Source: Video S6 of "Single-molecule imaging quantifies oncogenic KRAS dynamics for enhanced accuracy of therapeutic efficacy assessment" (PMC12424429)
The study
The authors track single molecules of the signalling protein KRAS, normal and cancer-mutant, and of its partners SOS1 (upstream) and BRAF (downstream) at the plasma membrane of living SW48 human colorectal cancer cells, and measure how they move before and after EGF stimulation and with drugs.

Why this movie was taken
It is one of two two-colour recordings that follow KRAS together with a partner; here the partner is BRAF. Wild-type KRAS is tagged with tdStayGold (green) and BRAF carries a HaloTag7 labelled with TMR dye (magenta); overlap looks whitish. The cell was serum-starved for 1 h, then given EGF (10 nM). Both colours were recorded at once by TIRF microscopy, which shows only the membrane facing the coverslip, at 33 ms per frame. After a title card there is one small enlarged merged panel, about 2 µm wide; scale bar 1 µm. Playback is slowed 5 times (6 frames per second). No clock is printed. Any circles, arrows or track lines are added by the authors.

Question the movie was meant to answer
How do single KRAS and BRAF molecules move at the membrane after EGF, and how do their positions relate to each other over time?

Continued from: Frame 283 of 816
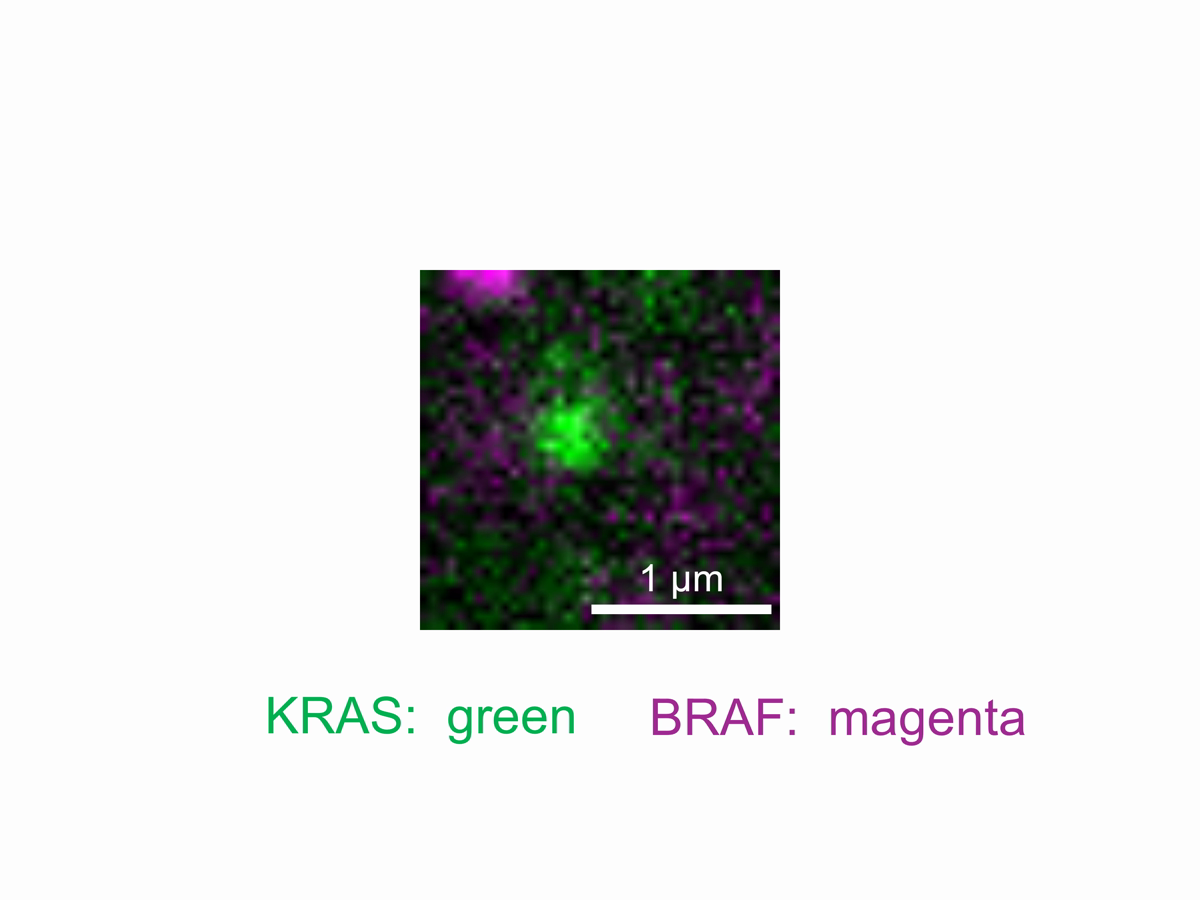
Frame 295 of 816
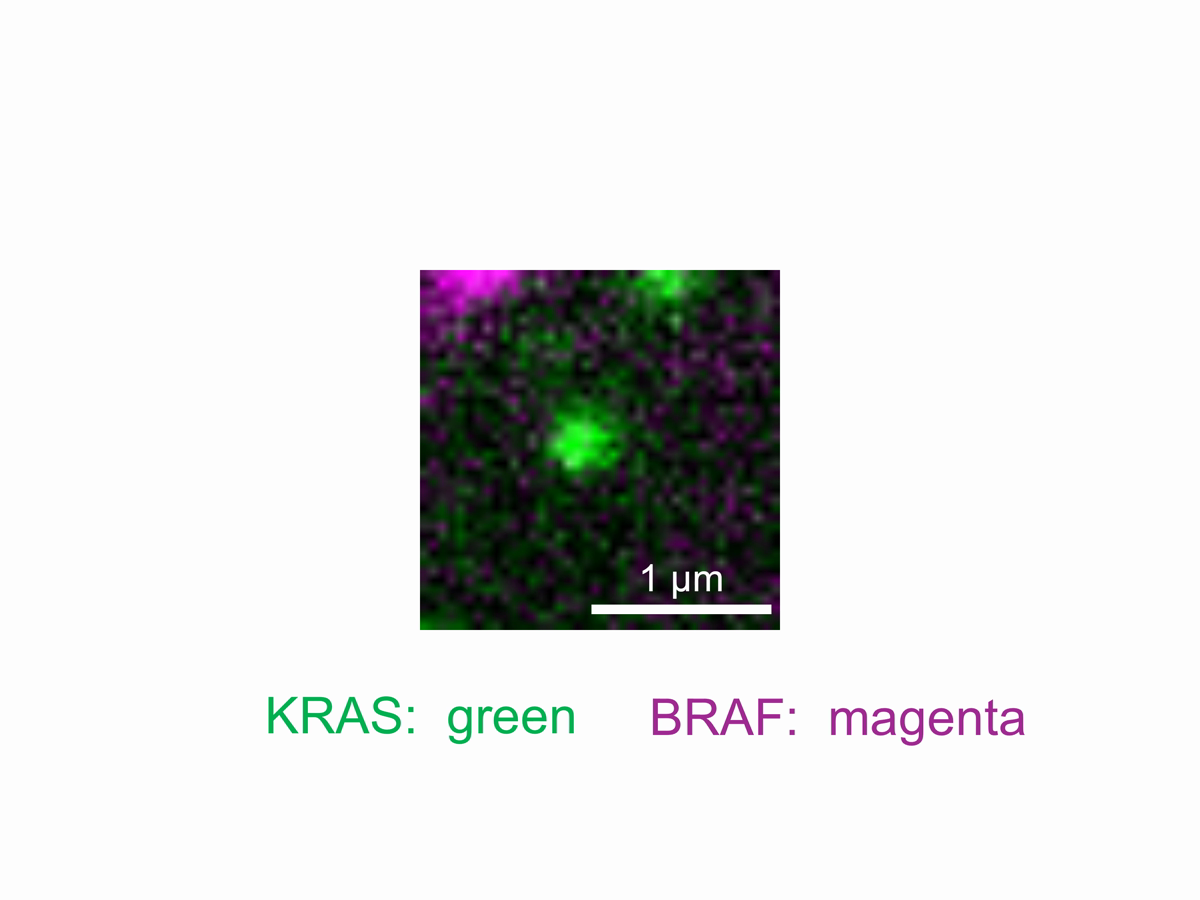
BRAF is staying at the membrane: its bright patch has remained at the same edge into a second consecutive exposure, which supports binding rather than a brief pass by cytosolic BRAF. Its signal has shifted or spread 0.1-0.3 µm along the edge, so it may be sliding within a small region, or a second BRAF may be beside it. The patch is cut off, so neither BRAF dimerisation nor its full motion can be judged, and KRAS just outside the area could be its anchor.

The paused KRAS has shifted less than 0.1 µm, giving roughly 230 ms near one site, still with no compact BRAF. The small shift fits a slow tether or tiny corral better than complete immobility. Its faint neighbour has left or gone dark. Another KRAS is now clear at the edge, about 1 µm from both BRAF and the paused KRAS; it probably came from the weak KRAS signal already there.

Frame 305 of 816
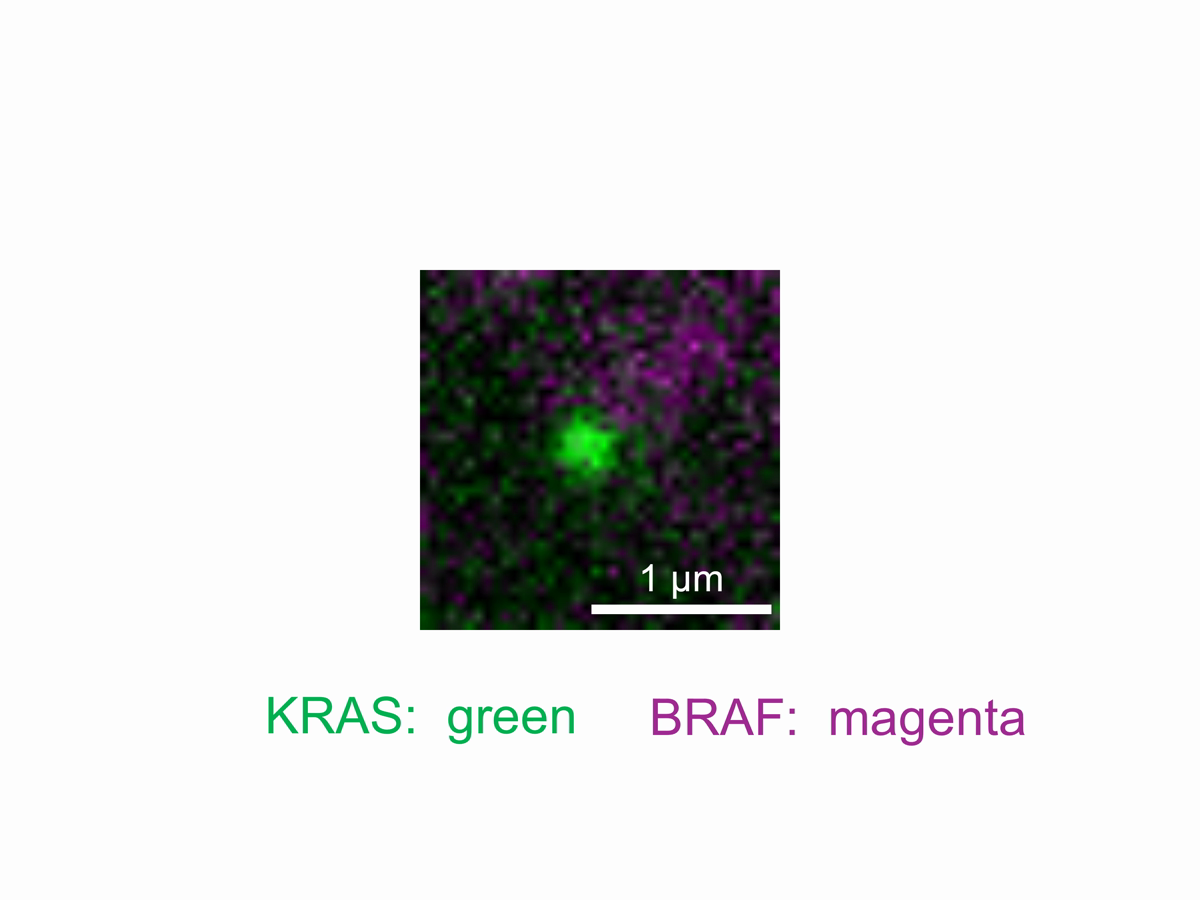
BRAF has probably moved closer to the paused KRAS without being captured by it. A dim, elongated BRAF signal, about 0.6-0.7 µm long, now reaches from roughly 0.8 µm away to within about 0.3 µm of KRAS, where there was only sparse speckle. That is more spread than a typical membrane-bound molecule would show in one 33 ms exposure (about 0.25 µm at 0.5 µm²/s), so BRAF may be only loosely attached, skimming the membrane or just landing; two dim molecules are also possible. It is denser than the usual noise, but one frame cannot settle this.

The bright BRAF at the edge has gone after two exposures (about 70 ms), by release, bleaching or leaving the area. It is unlikely to be the same molecule, since the new signal lies about 1.2 µm away only 33 ms later. The edge KRAS has gone too.

The paused KRAS has moved less than 0.05 µm, extending its stay to about 270 ms, still without compact BRAF on it.

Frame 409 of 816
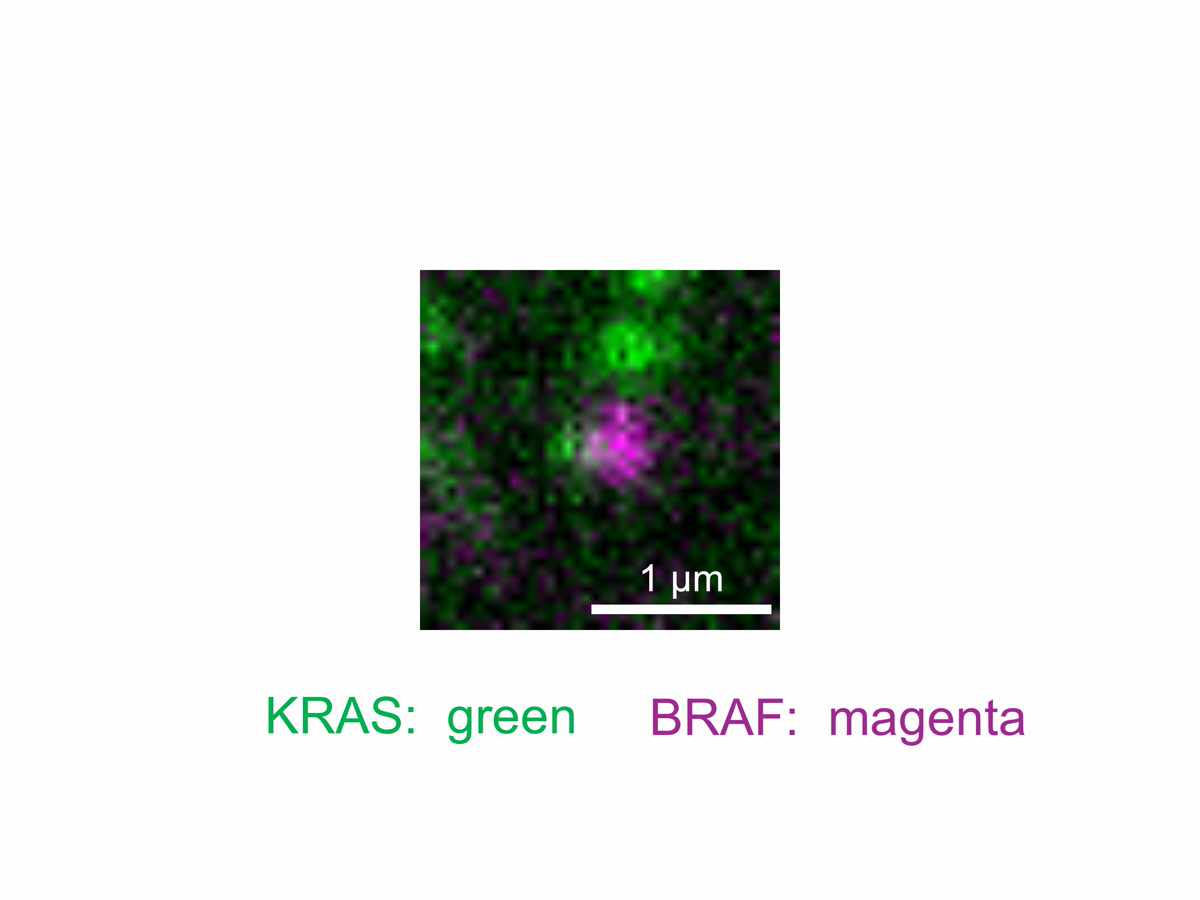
BRAF has now bound the membrane beside the paused KRAS, the closest the two have come so far. It seems to have come in over three consecutive exposures: a dim, blurred BRAF about 0.35 µm from the held KRAS and next to a passing second KRAS, then about 0.3 µm away, then bright and compact about 0.2 µm from the held KRAS, with a pale overlap between them. That sequence fits BRAF sliding along the membrane, or landing and being caught; the passing KRAS could have delivered it, but this is a guess. Capture by KRAS-GTP is possible, but proximity is not a complex; untagged RAS could also hold BRAF.

KRAS had stayed within roughly 0.1 µm of its site for about 0.6 s, nearly all of it without visible BRAF, so BRAF did not cause that pause. In the exposure where BRAF becomes bright, KRAS drops to about half its usual signal: one fluorophore of its tandem tag may have gone dark. The passing KRAS entered from the edge about 130 ms earlier and is now about 0.5 µm from BRAF, still diffusing.

The elongated BRAF I thought was approaching earlier was gone by the next exposure, so it was only a transient visit or noise.

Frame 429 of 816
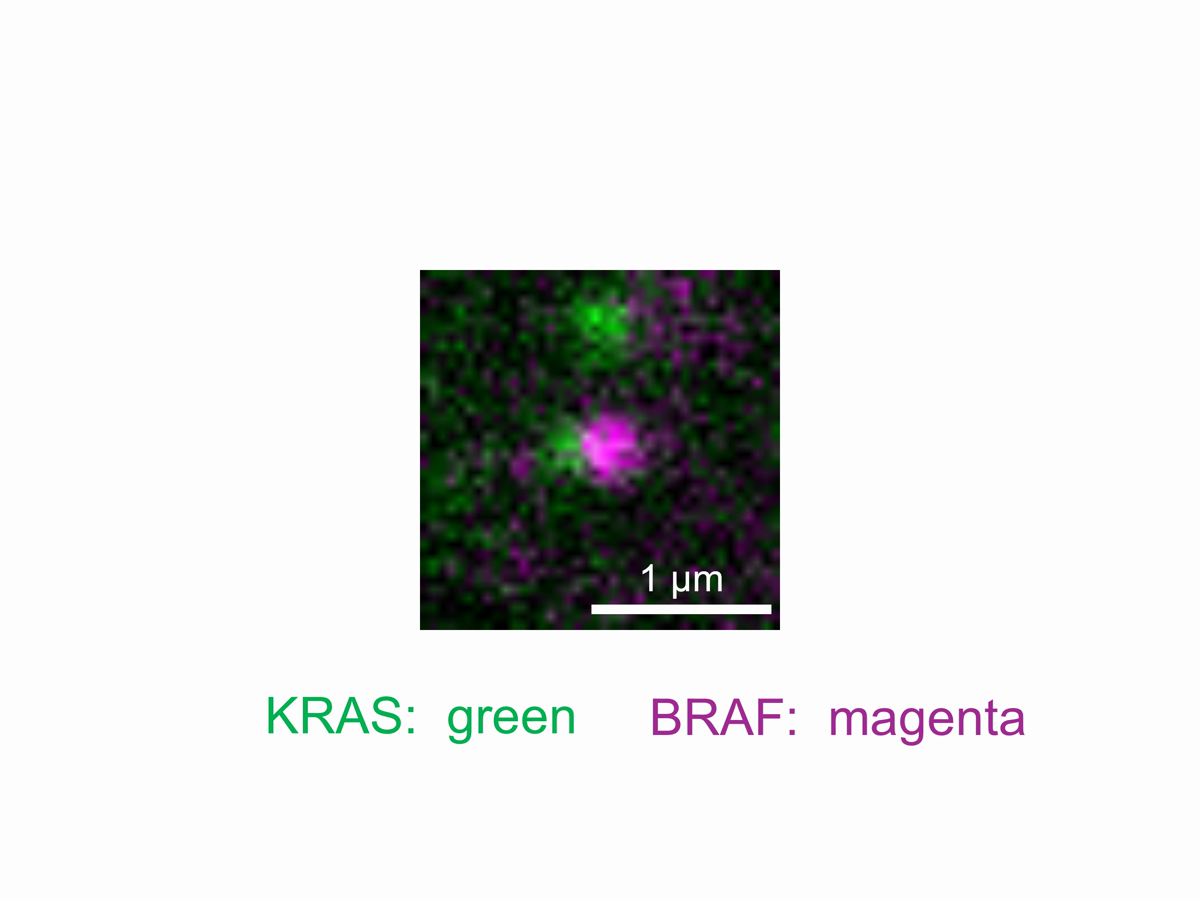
BRAF is now held beside KRAS, not merely passing it. BRAF has shifted only about 0.05 µm over two more exposures (about 70 ms), when free diffusion at 0.5 µm²/s would typically carry it about 0.36 µm. A dim KRAS persists on the same flank throughout, at the same site as before, so dimming of its tandem tag remains the better guess than departure.

Their centres remain roughly 0.2 µm apart, far wider than a direct KRAS-BRAF complex. Imperfect alignment of the two colours could create a steady offset, although in the companion recording KRAS and SOS1 coincide within about 0.03 µm. Otherwise, they probably share a slow assembly or small membrane domain, with untagged RAS holding BRAF. Because both are nearly still, shared movement remains untested.

BRAF looks more compact, with little change in total signal, which fits tighter confinement of one molecule. The neighbouring KRAS has moved about 0.2 µm and is now about 0.7 µm from BRAF, so it is not attached to this pair.

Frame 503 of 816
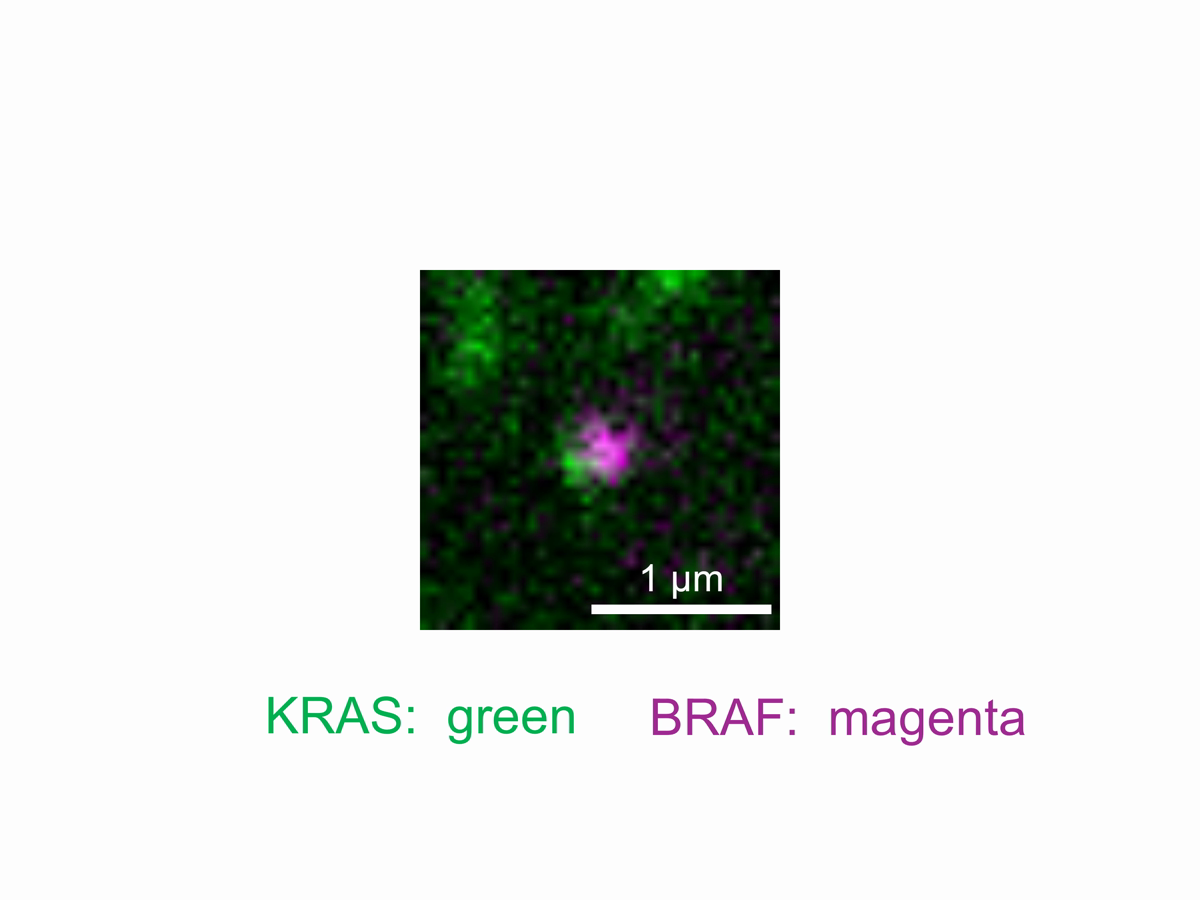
KRAS and BRAF now look like partners in one slow, lasting assembly. BRAF has stayed within about 0.05 µm for roughly 230 ms more (about 300 ms since it became bright), when free diffusion at 0.5 µm²/s would typically carry it about 0.7 µm. The dim KRAS became bright again on the same flank after four dim exposures (about 130 ms), giving a clear pale overlap with BRAF for four exposures, then fell back to about half. Such two-level jumps support a fluctuating tandem tag on one KRAS, though a second KRAS joining the site is possible.

The offset between their centres stays near 0.15 µm while KRAS brightness changes, so imperfect colour alignment could hide a direct KRAS-GTP-BRAF complex; two anchors in one small domain would look the same.

Other KRAS molecules nearby come, go and spread out, so the membrane itself remains fluid. KRAS ends dim and BRAF only slightly dimmer, but they have not visibly parted. Bleaching or blinking of the KRAS tag explains this better than dissociation.

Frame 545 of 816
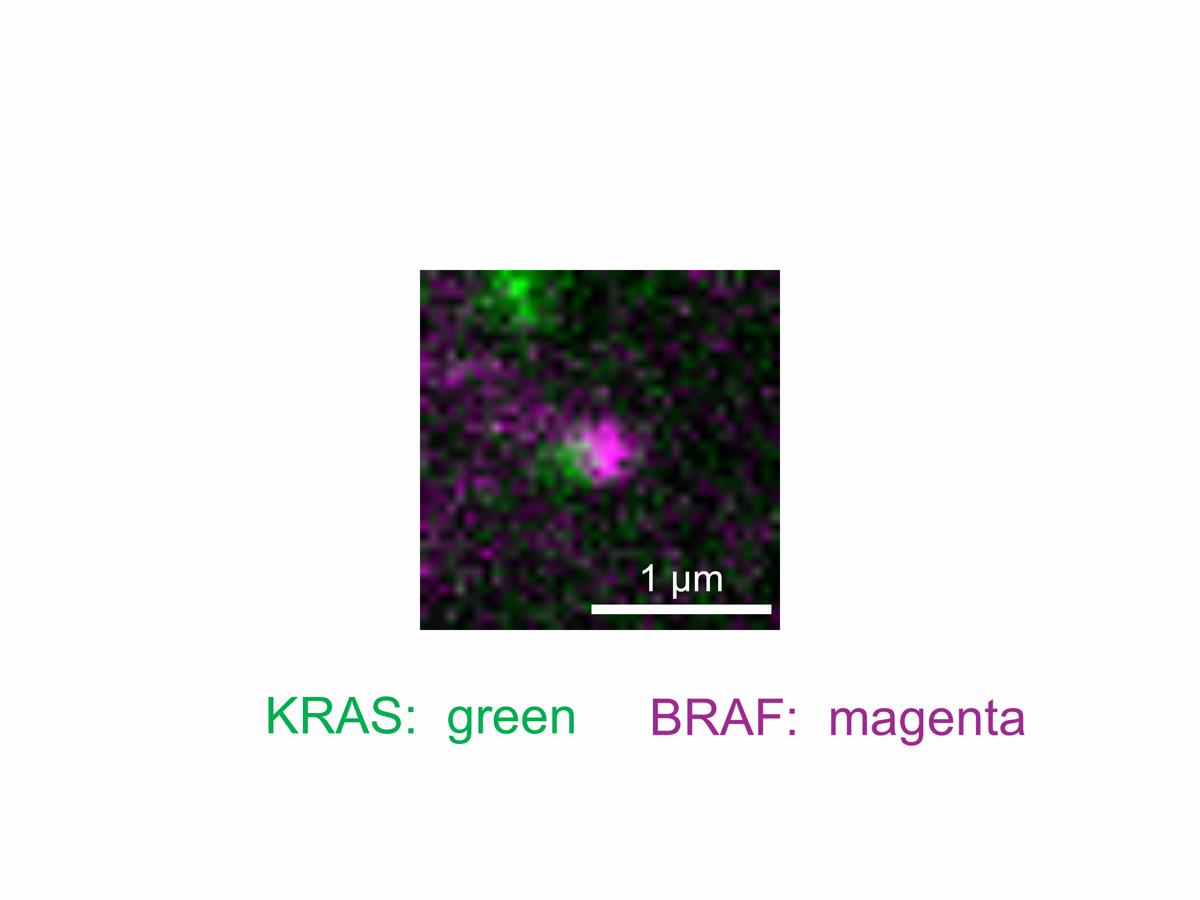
KRAS and BRAF remain held together, so the dimming that ended the last interval was not a completed separation. Over four exposures (about 130 ms), both have stayed within roughly 0.1 µm of their sites, when free diffusion at 0.5 µm²/s would typically carry each about 0.5 µm. BRAF has now been bound for around 0.45 s, and the KRAS site has lasted about 1 s. A stable contact through both the RAS-binding and cysteine-rich domains of BRAF would fit, though repeated rebinding within one small assembly could look the same.

KRAS brightens for one exposure and then dims, while BRAF ends bright and compact. These independent fluctuations look more like fluorophore behaviour than joint dissociation. Their 0.15-0.2 µm offset persists, leaving direct binding unresolved.

Neighbouring KRAS spreads and leaves, and another appears near the edge, so the surrounding membrane is still fluid. Diffuse BRAF speckle on the KRAS side has increased, but without a second compact spot it is no evidence of further recruitment.

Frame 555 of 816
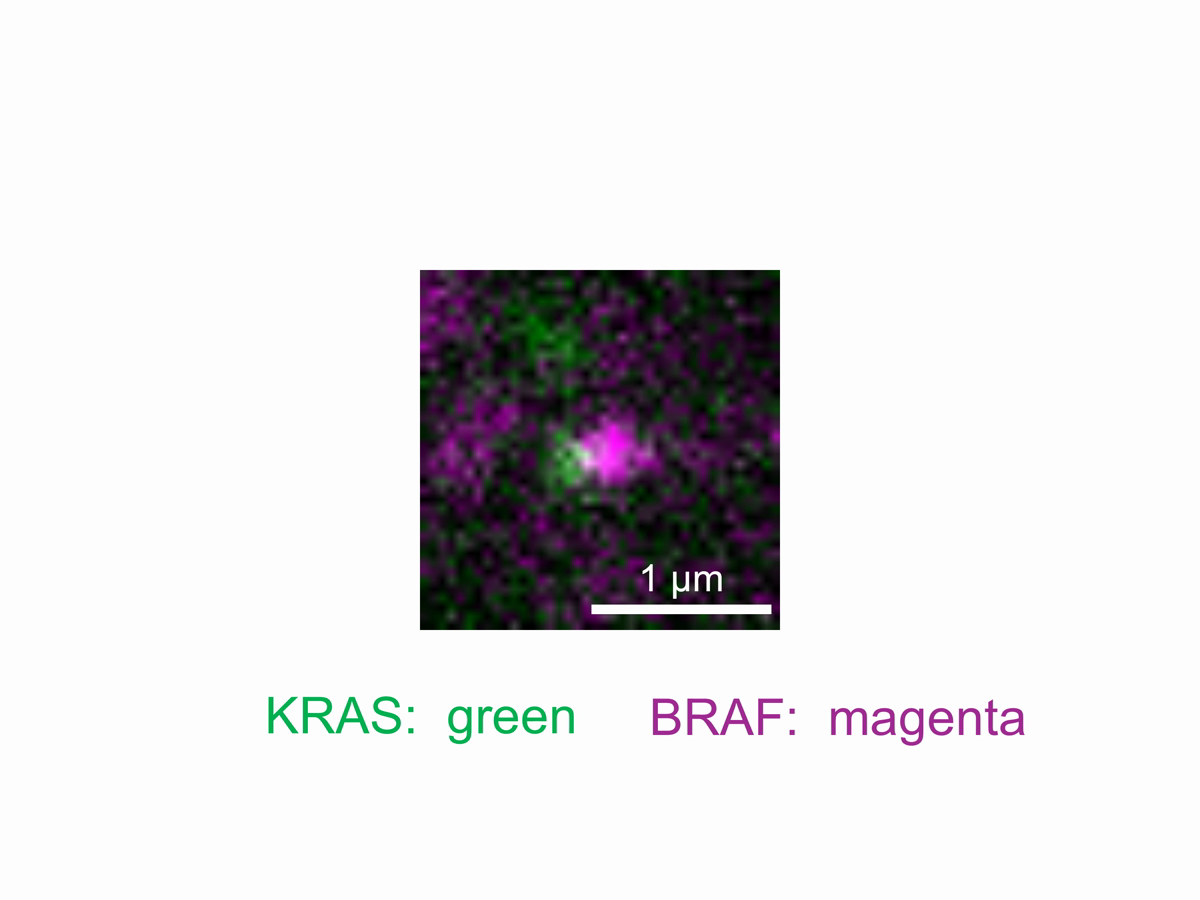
KRAS and BRAF remain side by side in the same slow assembly. In one further exposure (33 ms), each has shifted less than about 0.05 µm, extending BRAF's stay to just under 0.5 s. Their centres are still about 0.2 µm apart with a narrow pale overlap, so there is no sign of dissociation. Because neither has travelled, shared movement is still untested. BRAF's signal spreads slightly farther on the flank away from KRAS, which could be a small wobble, a second BRAF or photon noise; it is no evidence of dimerisation.

A neighbouring KRAS gives a useful contrast. It probably moved about 0.4 µm inward from the edge while becoming dim and broad, a long but possible step for free diffusion (typically 0.26 µm at 0.5 µm²/s in this time). It is now about 0.65 µm from the held KRAS, so the restraint is local to the pair. The diffuse BRAF signal on the KRAS side has redistributed without forming a compact spot, which fits noise or unbound BRAF better than recruitment.

